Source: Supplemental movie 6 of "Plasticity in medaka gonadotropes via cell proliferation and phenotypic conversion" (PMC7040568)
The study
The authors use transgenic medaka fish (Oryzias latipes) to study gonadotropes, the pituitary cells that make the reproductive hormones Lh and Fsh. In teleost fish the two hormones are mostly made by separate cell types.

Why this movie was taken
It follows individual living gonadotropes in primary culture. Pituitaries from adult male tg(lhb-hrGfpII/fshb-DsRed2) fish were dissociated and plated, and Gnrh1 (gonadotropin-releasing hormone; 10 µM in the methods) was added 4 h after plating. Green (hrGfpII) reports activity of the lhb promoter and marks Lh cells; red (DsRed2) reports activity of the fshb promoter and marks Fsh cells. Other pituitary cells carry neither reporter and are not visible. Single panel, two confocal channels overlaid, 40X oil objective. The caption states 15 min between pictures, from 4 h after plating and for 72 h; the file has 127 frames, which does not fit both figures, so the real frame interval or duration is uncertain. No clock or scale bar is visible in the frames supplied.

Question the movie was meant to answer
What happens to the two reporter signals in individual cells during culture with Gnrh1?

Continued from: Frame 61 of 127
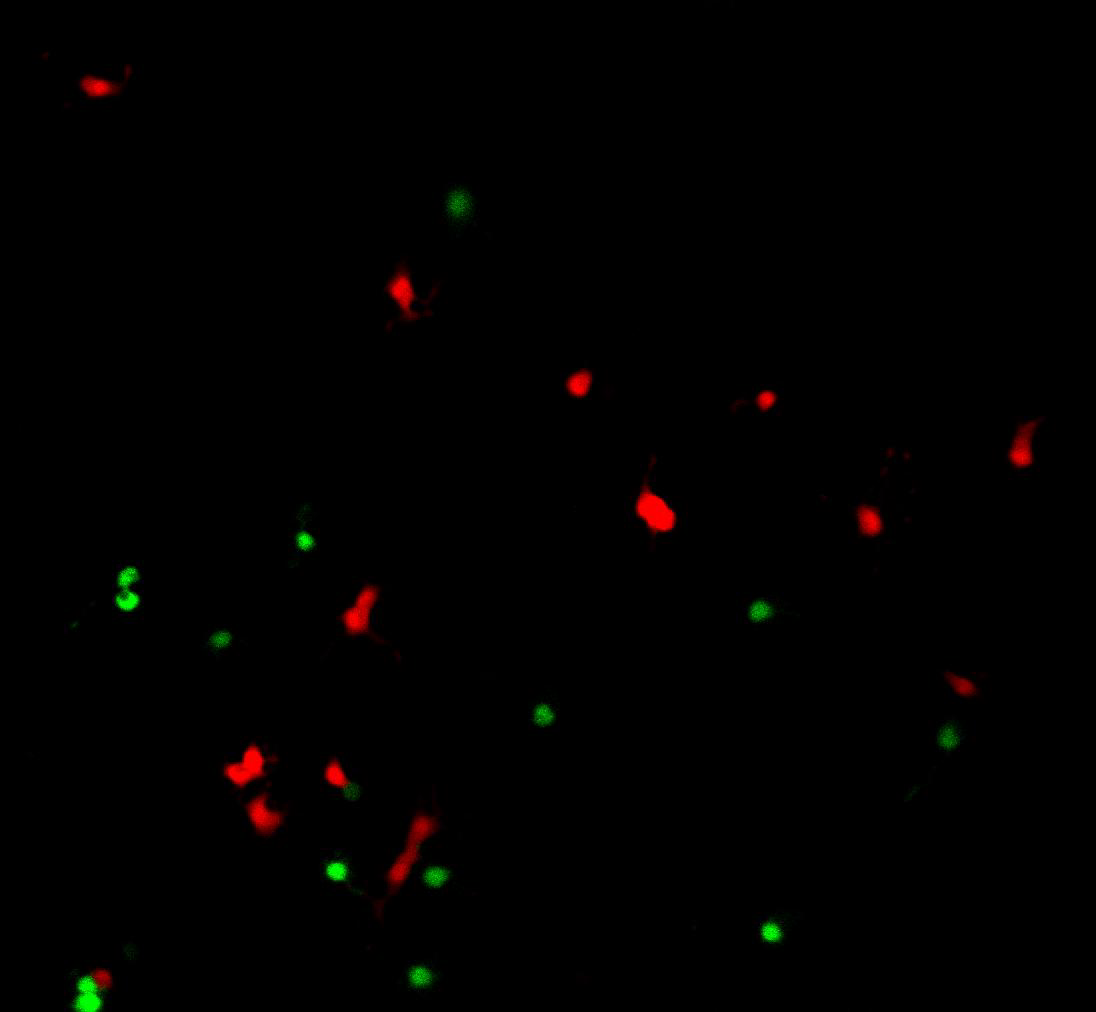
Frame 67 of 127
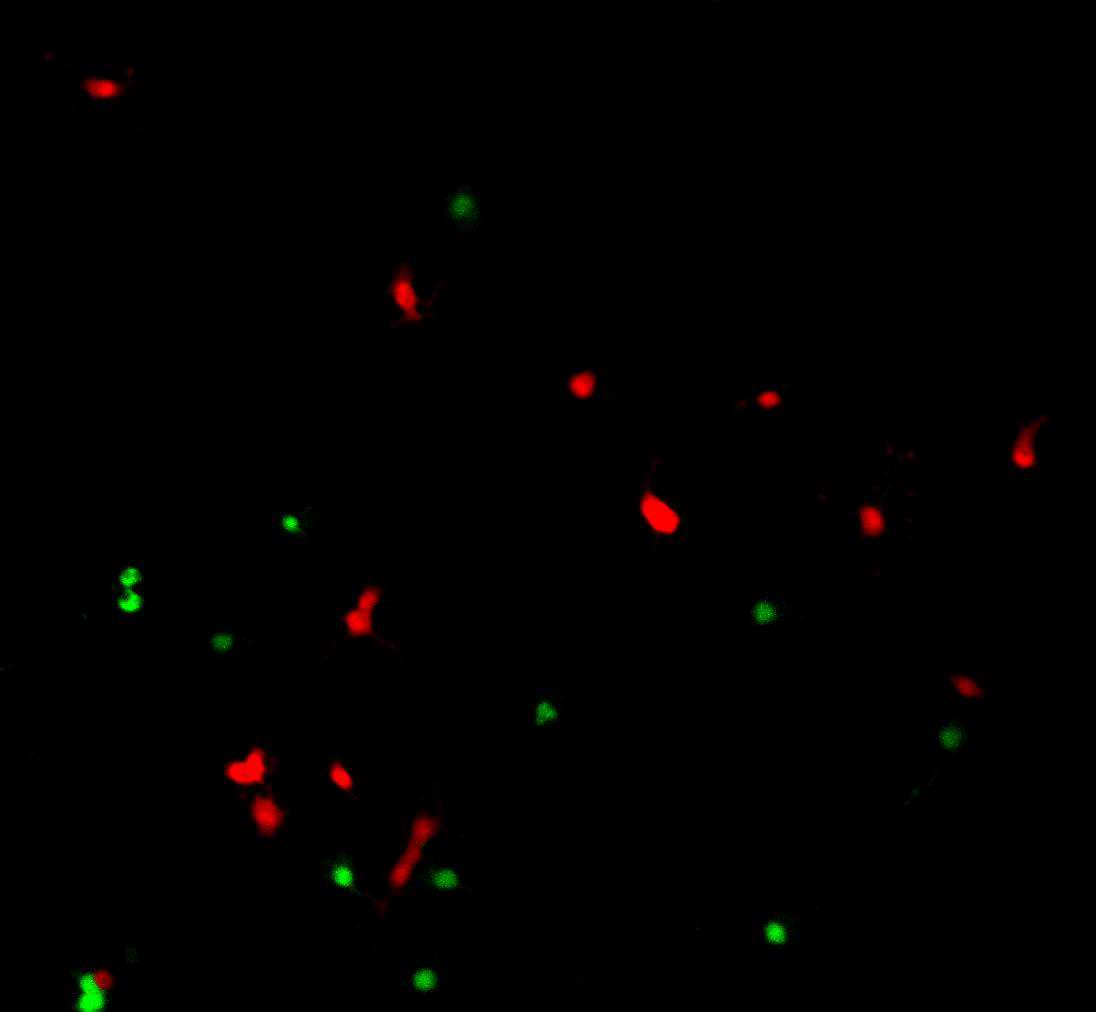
One Lh cell is lost outright: the dim cell touching the small Fsh cell fades further and swells slightly by frame 62, then is gone at frame 63. hrGfpII should persist after transcription stops, so lhb shutdown cannot explain so abrupt a loss. Swelling and fading before disappearance suggest a failing membrane followed by lysis, but the cell lifting out of focus and detaching would look similar. Its Fsh partner keeps its signal and gains no lhb label, so their contact led to neither visible uptake nor double labelling.

The isolated Lh cell reverses, moving back along its strand and away from the mid-field Fsh pair before slowing. The strand therefore probably remained an attached process that could pull the body back, rather than just a passive remnant.

Other cells keep reshaping. The Fsh cell below the bright Fsh pair fills its notch and elongates toward that pair, so the crescent was transient. The Lh cell beside the lower Fsh pair regrows a faint extension, and the central Lh cell becomes lobed. No surviving cell is convincingly double-labelled.

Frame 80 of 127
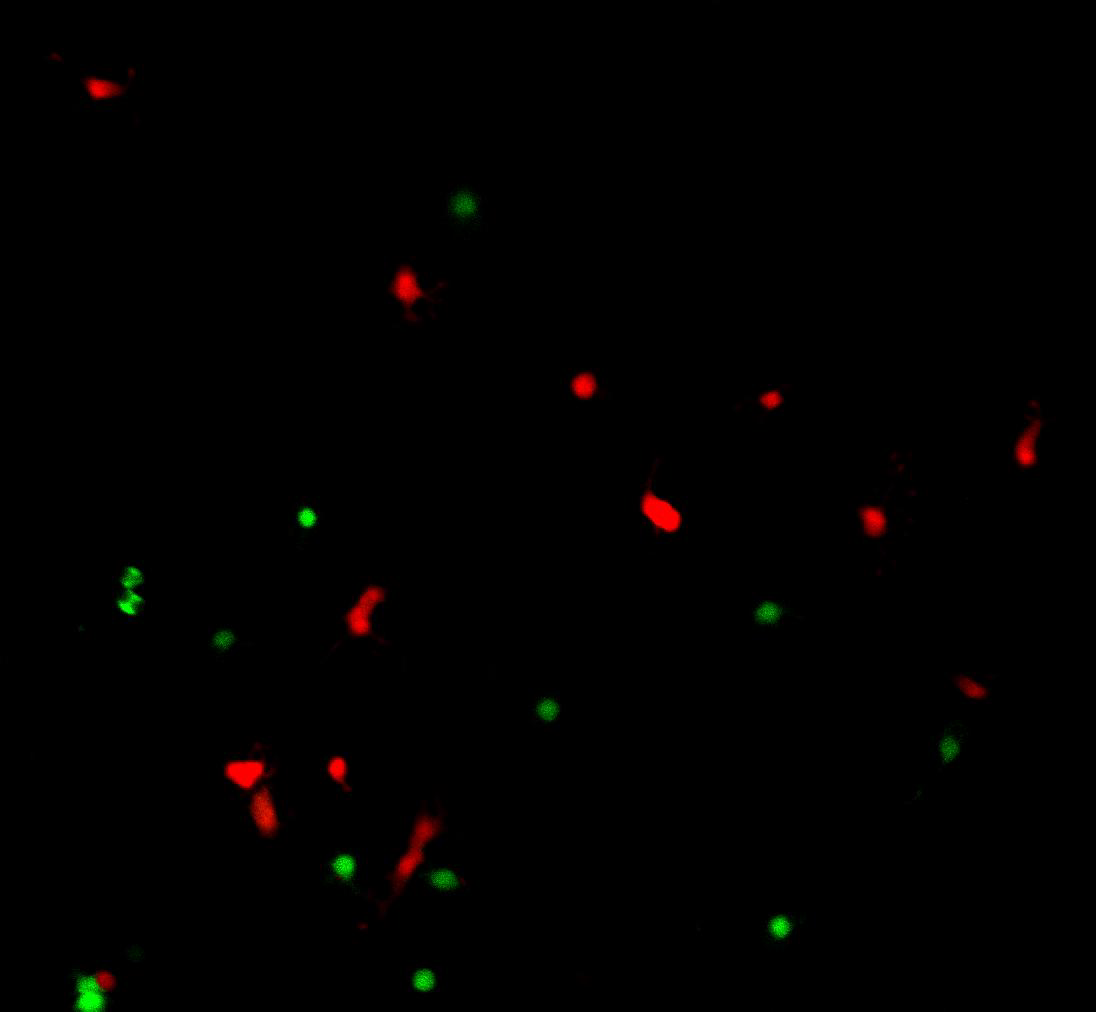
One Fsh cell is now probably switching on its lhb promoter, the first identity change in this culture. The cell below the bright Fsh pair carries only DsRed2 at the start of the interval; hrGfpII then begins to rise near frame 73 and reaches about five times its background level by frame 80, filling the same outline. No visible Lh cell touches it, and the brighter pair above stays at background, so neither contact nor spill-over from strong DsRed2 explains the rise. Given the time needed for maturation, transcription probably began some hours before.

Shape changes continue independently. The isolated Lh cell abruptly becomes a ragged patch with about a third of its former signal but no wider outline, then regains full brightness as a small, round body. It probably thinned below detection or left the focal plane for a few frames; recovery this complete needs no change in lhb transcription. The central Lh cell withdraws its lobes. The brighter Lh cell beside the lower Fsh pair reaches the pair's tip with a fine process, then largely loses it, so that contact was not stable. Late on, the rightmost Lh cell shifts toward its strand and elongates, perhaps an early step of translocation. The bright Fsh pair draws in its upper lobe. A small fshb speck at one Lh cell's edge cannot be assigned to it.

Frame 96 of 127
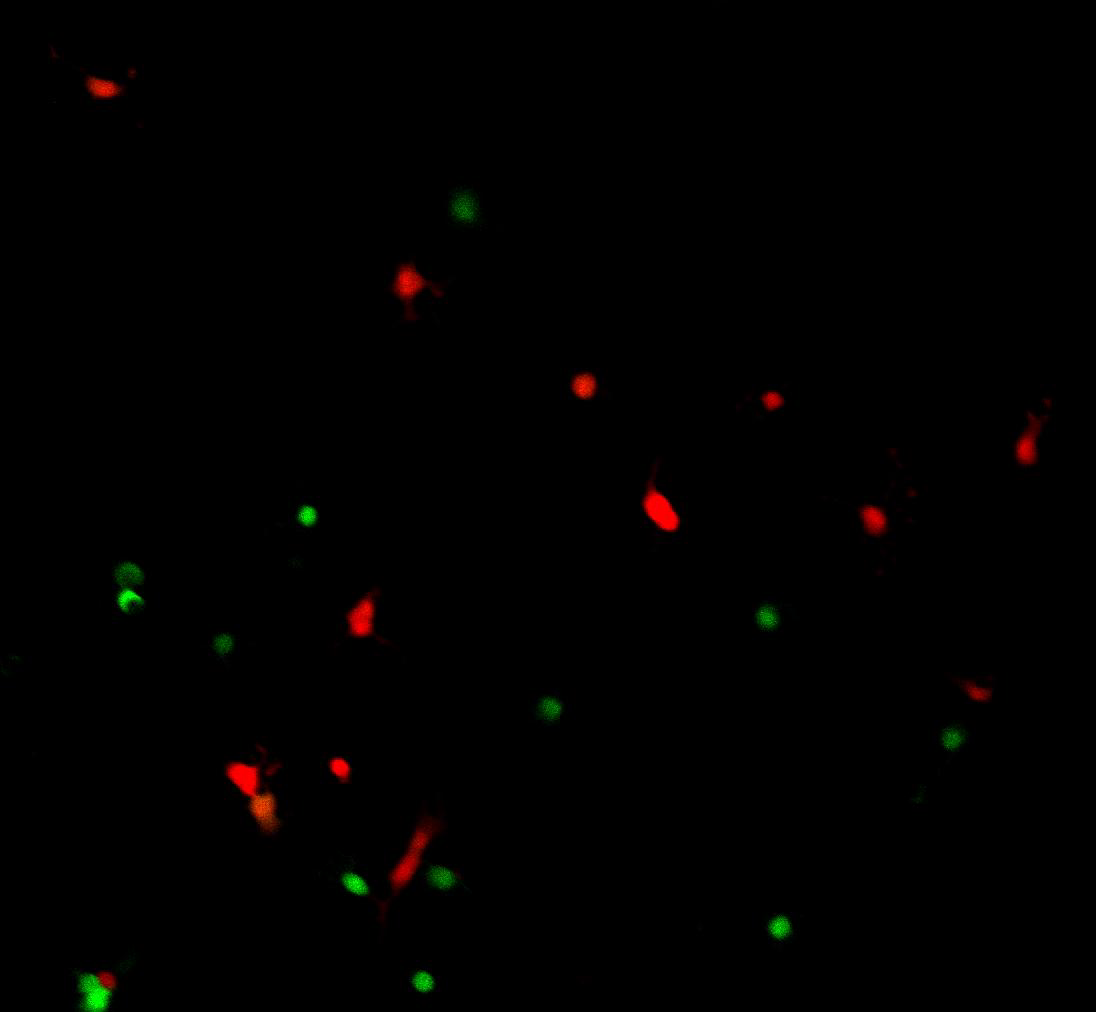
The lhb promoter is probably switching on in several Fsh cells within a short period. hrGfpII in the first double-labelled cell, below the bright Fsh pair, more than triples while its DsRed2 holds. From about frame 85 the round Fsh cell above the three-cell cluster and the one at the far upper left begin to gain it too, reaching several times background by frame 96; the Fsh cell beneath the uppermost Lh cell follows slightly later. The upper cells of the mid-field and lower Fsh pairs show only a faint rise. The second signal fills each cell's own outline, and most of these cells touch no visible Lh cell, so migration or uptake is unlikely. The gradual increase suits new transcription, translation and maturation.

Other Fsh cells, including some of the brightest, stay at background. Spill-over from DsRed2 would not spare them, and general culture autofluorescence should not either, although stress in a few cells could still contribute. Continued DsRed2 may mean fshb is still active or merely that the protein persists.

Reshaping continues separately. The brighter Lh cell beside the lower Fsh pair extends a process toward the pair's tip, then elongates and shifts along it, resembling translocation. The mid-field Fsh pair draws together. The rightmost Lh cell rounds up away from its strand, so the translocation suggested earlier did not follow. In the leftmost Lh pair, the upper cell swells and dims.

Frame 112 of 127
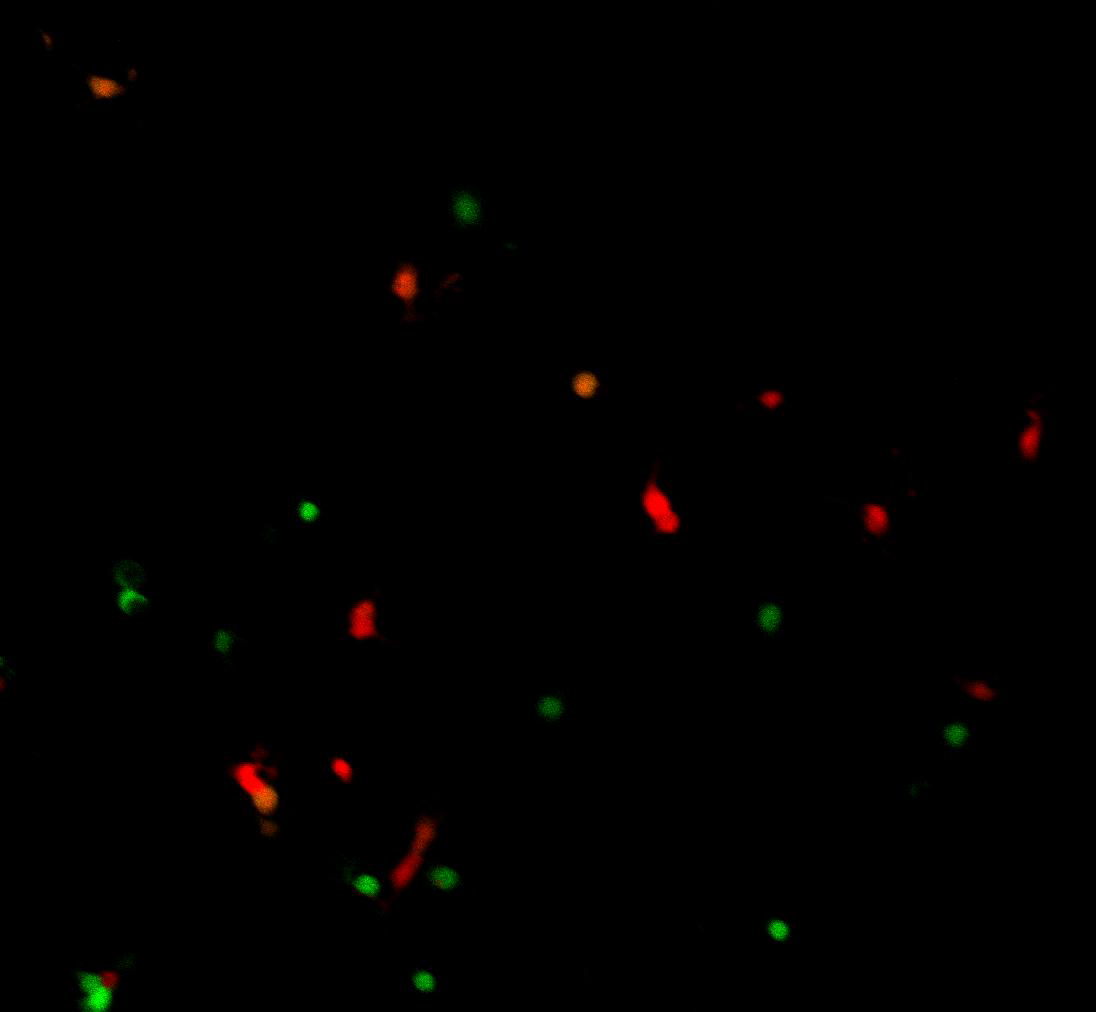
The Fsh cells that have begun to express lhb keep accumulating its reporter, at different rates. hrGfpII rises three- to fourfold in the round Fsh cell above the three-cell cluster, the far upper-left cell and the cell beneath the uppermost Lh cell, while the first double-labelled cell climbs more slowly. The upper cell of the lower Fsh pair now also carries a weak signal that its touching partner lacks; the upper cell of the mid-field pair and the dim Fsh cell near the rightmost Lh cell gain only traces. In the upper-left cell both reporters also fill the swellings of its processes, as expected for shared cytoplasm. The fall in DsRed2 is no steeper than in Fsh cells that gain no hrGfpII, so it does not show fshb shutting down.

Visible change runs only from Fsh toward double labelling. A compact fshb speck appears over the Lh cell beside the lower pair, but it does not fill that cell, so it is more probably a cell fragment or neighbouring process than promoter activation.

The first double-labelled cell gathers against the bright pair, leaving a small double-labelled remnant. The brighter Lh cell beside the lower Fsh pair advances, then rounds up with a trailing strand, supporting translocation. The upper cell of the leftmost Lh pair becomes a wide, faint disc with a slightly brighter rim, perhaps around an unlabelled cell or vacuole.

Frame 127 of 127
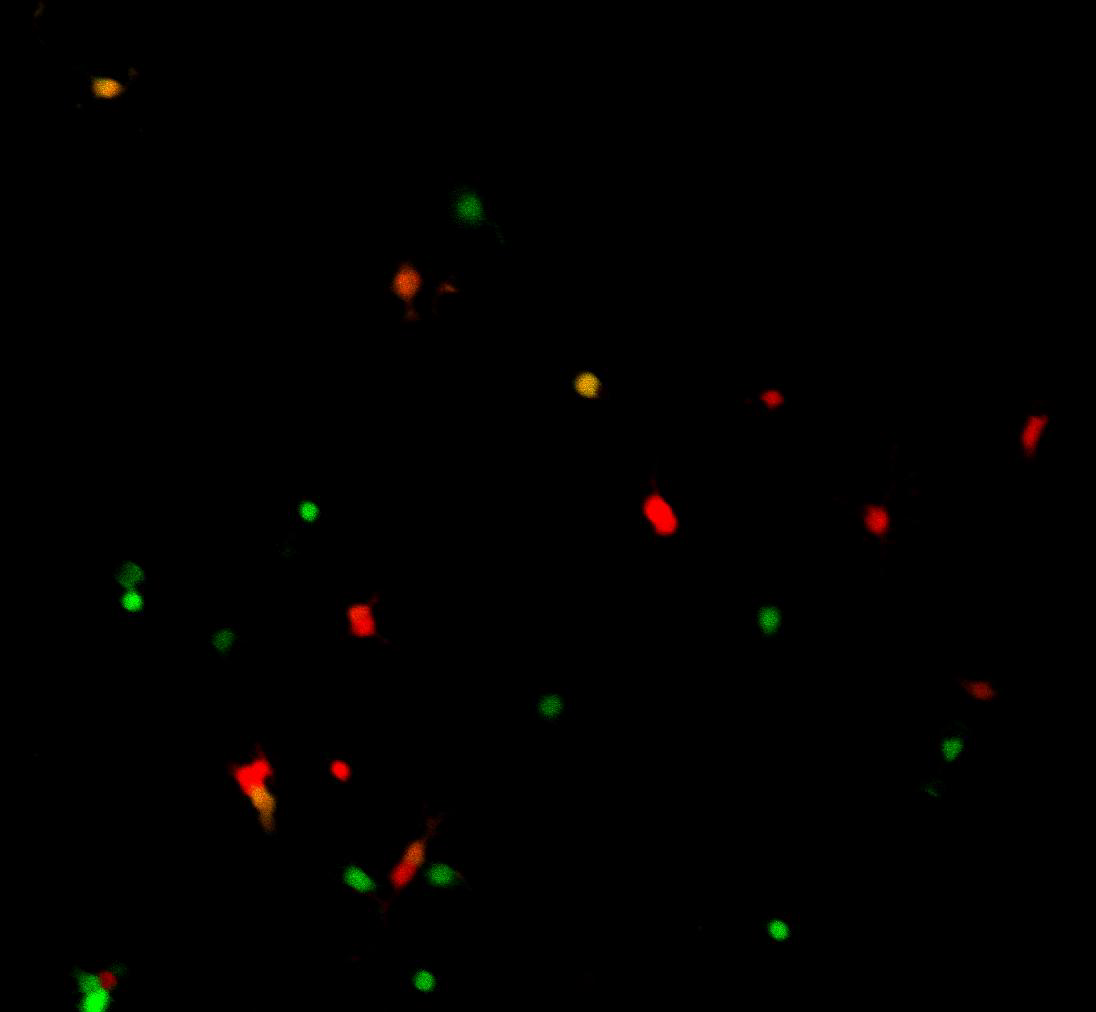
A subset of Fsh cells keeps accumulating the lhb reporter, so these cells end the movie probably bi-hormonal at the promoter level rather than fully converted. hrGfpII nearly doubles again in the round Fsh cell and the far upper-left one, reaching the level of the dimmer Lh cells, and rises more modestly in the cell beneath the uppermost Lh cell. DsRed2 follows the same course as in Fsh cells without hrGfpII, so no specific loss is visible; persistence could still hide falling fshb transcription.

The upper cell of the lower Fsh pair brightens most in proportion, partly because it shortens and concentrates, while its partner stays almost DsRed2-only. The upper cell of the mid-field pair shows the same difference more faintly. Unequal responses within touching pairs suggest cell-intrinsic readiness. An Fsh cell in contact with very bright Lh cells at the lower left edge gains no clear hrGfpII, so contact alone is not sufficient. No Lh cell convincingly gains DsRed2: the speck over one of them has almost gone.

The first double-labelled cell stretches back into its supposed remnant, which was therefore probably still attached. In the leftmost Lh pair, the lower cell quickly becomes round and evenly bright, while the upper recovers only partly. The brighter Lh cell beside the lower Fsh pair elongates back along its trailing strand, partly undoing its advance.

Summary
In medaka, Gnrh raises calcium strongly in Lh cells and more weakly in Fsh cells (PMC11211334), so both types could respond here. The reporters follow lhb and fshb promoter activity, with a delay for protein maturation and persistence. Gonadotropes start as separate, mostly rounded Lh and Fsh cells. By frame 30 Fsh cells have extended processes and one has shifted its body along its own process. Lh cells spread later, then extend, retract and sometimes move back and forth (frames 41-127). Some Fsh cells pull together with same-type partners, and one dim Lh cell fades, swells slightly and vanishes at frame 63, probably by lysis.

Reporter identity stays stable for more than half the movie. One Fsh cell begins to gain the lhb reporter near frame 73, and others follow from about frames 82-90. By frame 127 five of roughly 19 Fsh cells clearly carry both and two more do so faintly. Counting from 4 h after plating, frame 73 falls near 22 h if frames are 15 min apart, or near 45 h if the movie spans 72 h; the last frame falls near 36 h or 76 h.

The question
Most cells keep their original reporter, but a subset of Fsh cells gradually adds hrGfpII. Their DsRed2 changes no more than in other Fsh cells, so they probably become bi-hormonal at the promoter level; full conversion to Lh identity is not shown. No Lh cell convincingly gains DsRed2. Frame 1 shows separate identities, frame 80 the first double-labelled cell, frames 96 and 112 the rise in several more, and frame 127 the outcome. Migration is unlikely, because the same bodies can be followed and several touch no visible Lh cell. Spill-over or general autofluorescence is also unlikely, because other Fsh cells, including the brightest, stay at background.

Gnrh1 cannot be called the cause. In the study's companion time-lapse, whose content matches the movie 5 caption and mentions no Gnrh1, at least one Fsh cell away from visible Lh cells also gains hrGfpII. Culture itself may therefore be enough, although Gnrh1 could change how often or how fast this happens. Persistent DsRed2 may hide fshb shutdown, and hormone content is not seen.

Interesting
First, lhb activation differs between touching Fsh cells: in the lower pair, and more faintly in the mid-field pair, the upper cell gains hrGfpII and its partner hardly does. This could reflect differences in Gnrh receptors or lhb chromatin. The difference is fairly clear, its cause a guess. Reporter imaging followed by single-cell RNA and chromatin profiling, with and without Gnrh1, would test it.

Second, the isolated Lh cell slides along a strand and returns (frames 50-67). Medaka Lh cells joined by extensions in culture pull together as the extensions shorten (PMC7842944); here no Lh partner is visible, so the strand may instead be a reversible tether to the dish or to an unlabelled cell. I am confident of the movement but unsure of its mechanism. Cutting the strand by laser, or inhibiting myosin II, should stop the return if the strand pulls.

Third, the leftmost Lh pair develops notches and dim regions inside a brighter rim (frames 61-115); the lower cell then fills in, while the upper recovers only partly. These could be vacuoles, large secretory compartments, or cytoplasm wrapped around unlabelled cells. The shape change is clear, its meaning uncertain. Membrane and nuclear dyes with three-dimensional imaging would distinguish these.

